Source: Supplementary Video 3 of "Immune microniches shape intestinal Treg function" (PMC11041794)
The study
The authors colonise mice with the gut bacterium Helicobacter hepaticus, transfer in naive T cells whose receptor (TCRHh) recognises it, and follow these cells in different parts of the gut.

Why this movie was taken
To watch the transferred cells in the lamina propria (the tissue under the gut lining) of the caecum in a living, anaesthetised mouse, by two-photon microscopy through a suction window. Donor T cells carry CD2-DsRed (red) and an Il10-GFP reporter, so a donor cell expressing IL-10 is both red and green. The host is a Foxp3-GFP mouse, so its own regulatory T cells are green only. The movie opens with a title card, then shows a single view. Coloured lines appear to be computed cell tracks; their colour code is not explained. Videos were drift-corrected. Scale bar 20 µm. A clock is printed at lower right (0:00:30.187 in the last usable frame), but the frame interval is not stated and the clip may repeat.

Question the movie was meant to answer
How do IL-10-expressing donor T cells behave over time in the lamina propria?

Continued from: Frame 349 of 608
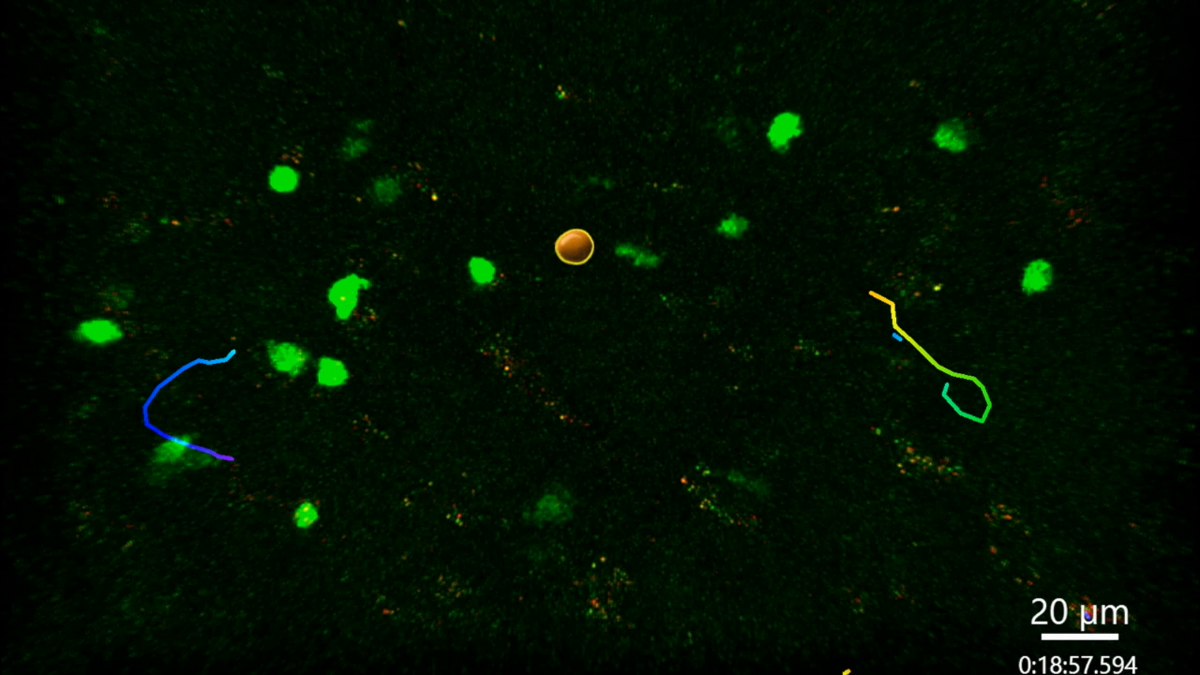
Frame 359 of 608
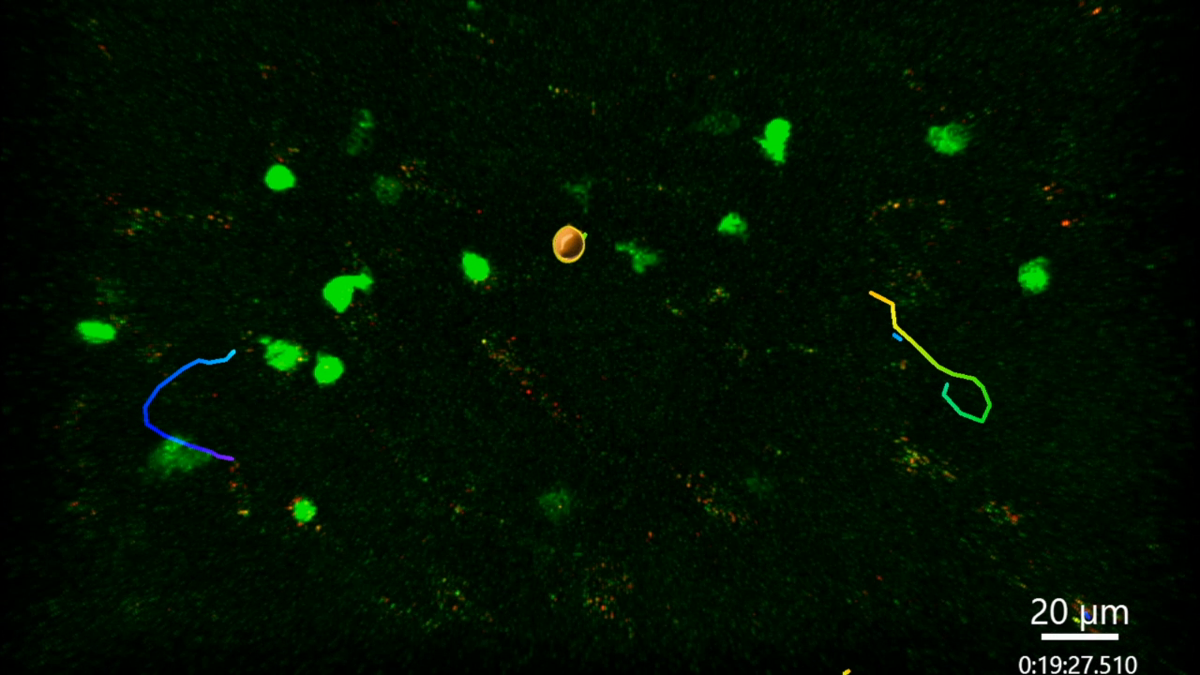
The central donor T cell remains anchored while remodelling its cortex: it narrows from a broad to an upright oval, and its shift of about 1.5 µm matches that of its nearest GFP-only neighbour, so most of this is probably tissue motion. The tiny bright point at the donor's edge is the end of its computed track, not GFP, so it says nothing about Il10. The donor keeps only a weak signal in the GFP channel.

The thin GFP cell beside it stays separate. Its near end hardly moves, but it spreads into a branched shape, probably extending actin-driven protrusions to probe around it. The gap widens mostly because the donor narrows. A dim GFP cell on another side brightens and extends a process toward the donor without visible contact, perhaps while rising into the imaged depth.

Among other GFP-only cells, one stretches by several micrometres, another bends into a hook and most stay local.

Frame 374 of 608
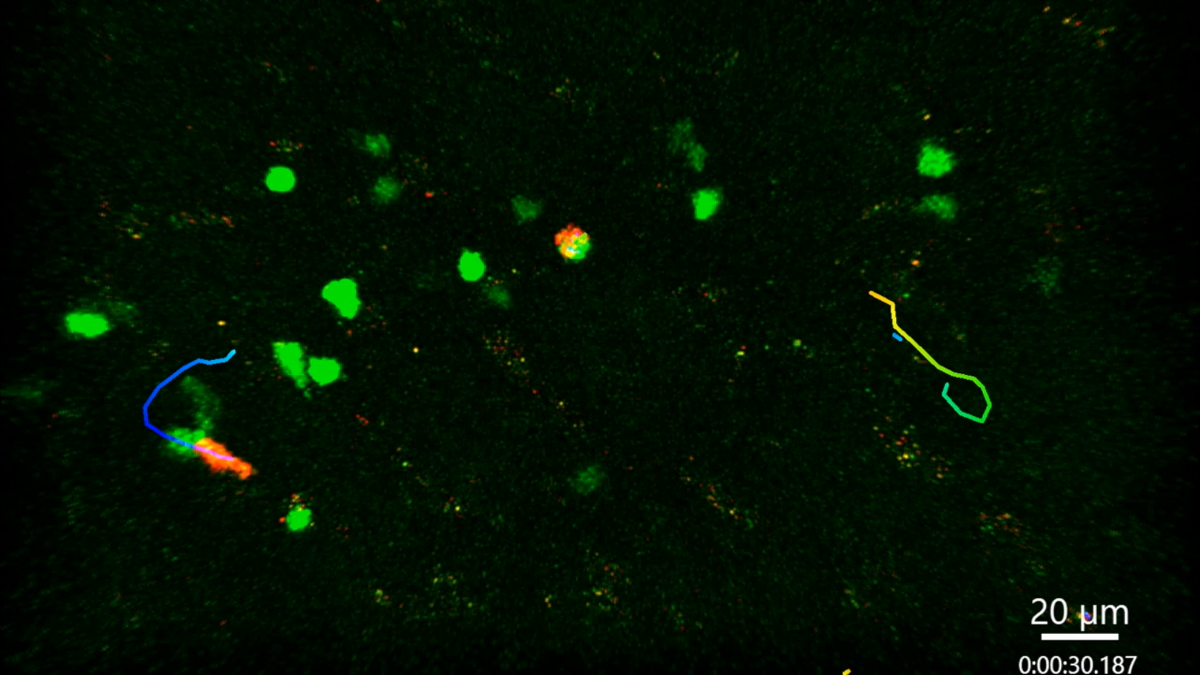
The central donor T cell ends the 20-minute recording within about 1–2 µm of where it began, extending a blunt point at 19:57: confined, but still remodelling. The clock then returns to zero and the first 30 s replay without the computed surfaces, so the abrupt change in cells is not biological.

The exposed markers show DsRed and bright GFP overlapping here, but not filling one body: GFP forms a rim past one side and the DsRed-rich protrusion that is withdrawn has little of it, their centres 2–4 µm apart. Since the GFP later parted from this donor, the pair at the start was most probably the donor with a GFP-only cell, presumably a host regulatory T cell, lying against or over it.

The left donor is continuous in DsRed, which favours one cell over two touching ones. It looks polarised, with a broad front and tapering rear, as it advances about 5 µm and meets the GFP neighbour. A weak GFP-channel signal follows its whole body and could reflect low Il10 expression or spill-over from DsRed; at its front, overlap with the neighbour adds to it.

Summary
In the caecal lamina propria, T cells crawl by extending an actin-driven front and contracting the rear. In earlier work, IL-10 signalling restrains intestinal macrophages in the presence of Helicobacter (PMC5778360). Here, donor cells moved in contrasting ways within one tissue. The central donor stayed within about 4 µm of its starting point for 20 minutes while repeatedly rounding and stretching. The left donor crawled past a GFP-only neighbour at up to roughly 11–14 µm/min, made a U-turn by about 4 minutes, then slowed and was lost from view by 6:59. A third donor was marked at 5 minutes, crawled along the depth limit into a loop almost 30 µm away, came back through its first position by about 14:30 and was lost by about 17 minutes. A bright GFP cell overlapped the central donor at first, was left behind when the donor slid aside at 12–13 minutes, and had crawled clear by 18 minutes. Most GFP-only cells, presumed host regulatory T cells, reshaped locally, but one travelled about 37 µm in 11.5 minutes. Abrupt appearances and losses probably reflect changes in depth or passage in blood. From frame 365 the recording replays without computed surfaces, exposing DsRed and GFP.

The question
Only partly. The central cell looks like an IL-10-expressing donor at first (frames 139, 161), but the bright GFP moved independently of its DsRed and parted from it (frames 277, 307, 337), so it most probably belonged to another cell. Without it, all three donors carry a similarly weak GFP-channel signal, which could be low Il10-GFP or spill-over from DsRed. If it is real, IL-10-expressing donors behave in more than one way: one confined, two crawling and turning back locally. If not, the movie shows no IL-10-expressing donor. In a companion movie from the study, a donor with clearer double signal crawls among CD206+ macrophages, although display settings differ. Neither secretion nor a link between IL-10 and slow movement can be read here.

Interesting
1. The central donor stayed put yet kept changing shape while other donors crawled. An unlabelled antigen-presenting cell could hold it, but T cells can also pause without antigen (PMC5747518). I am confident of the confinement, but not the cause. Labelled CD11c+ or CX3CR1+ cells, a calcium reporter and MHC class II blockade would test this.

2. A GFP cell, presumably a host regulatory T cell, lay against or over the central donor for more than 12 minutes, then stretched and left while the donor stayed. I am confident these are two cells, less so that their membranes touched, since the view is a projection. Different fluorophores for Il10 and Foxp3, a membrane label and the full depth stack would show it.

3. Two mobile donors turned back, one around a GFP-only neighbour and one on an out-and-back trip of about 9 minutes. This could be antigen search or steering by crypts and matrix. I am fairly confident the second is one cell, because faint DsRed links its two appearances, but two tracks show no general pattern. Imaging collagen and crypts, and tracking many cells alongside T cells of another specificity, would test this.

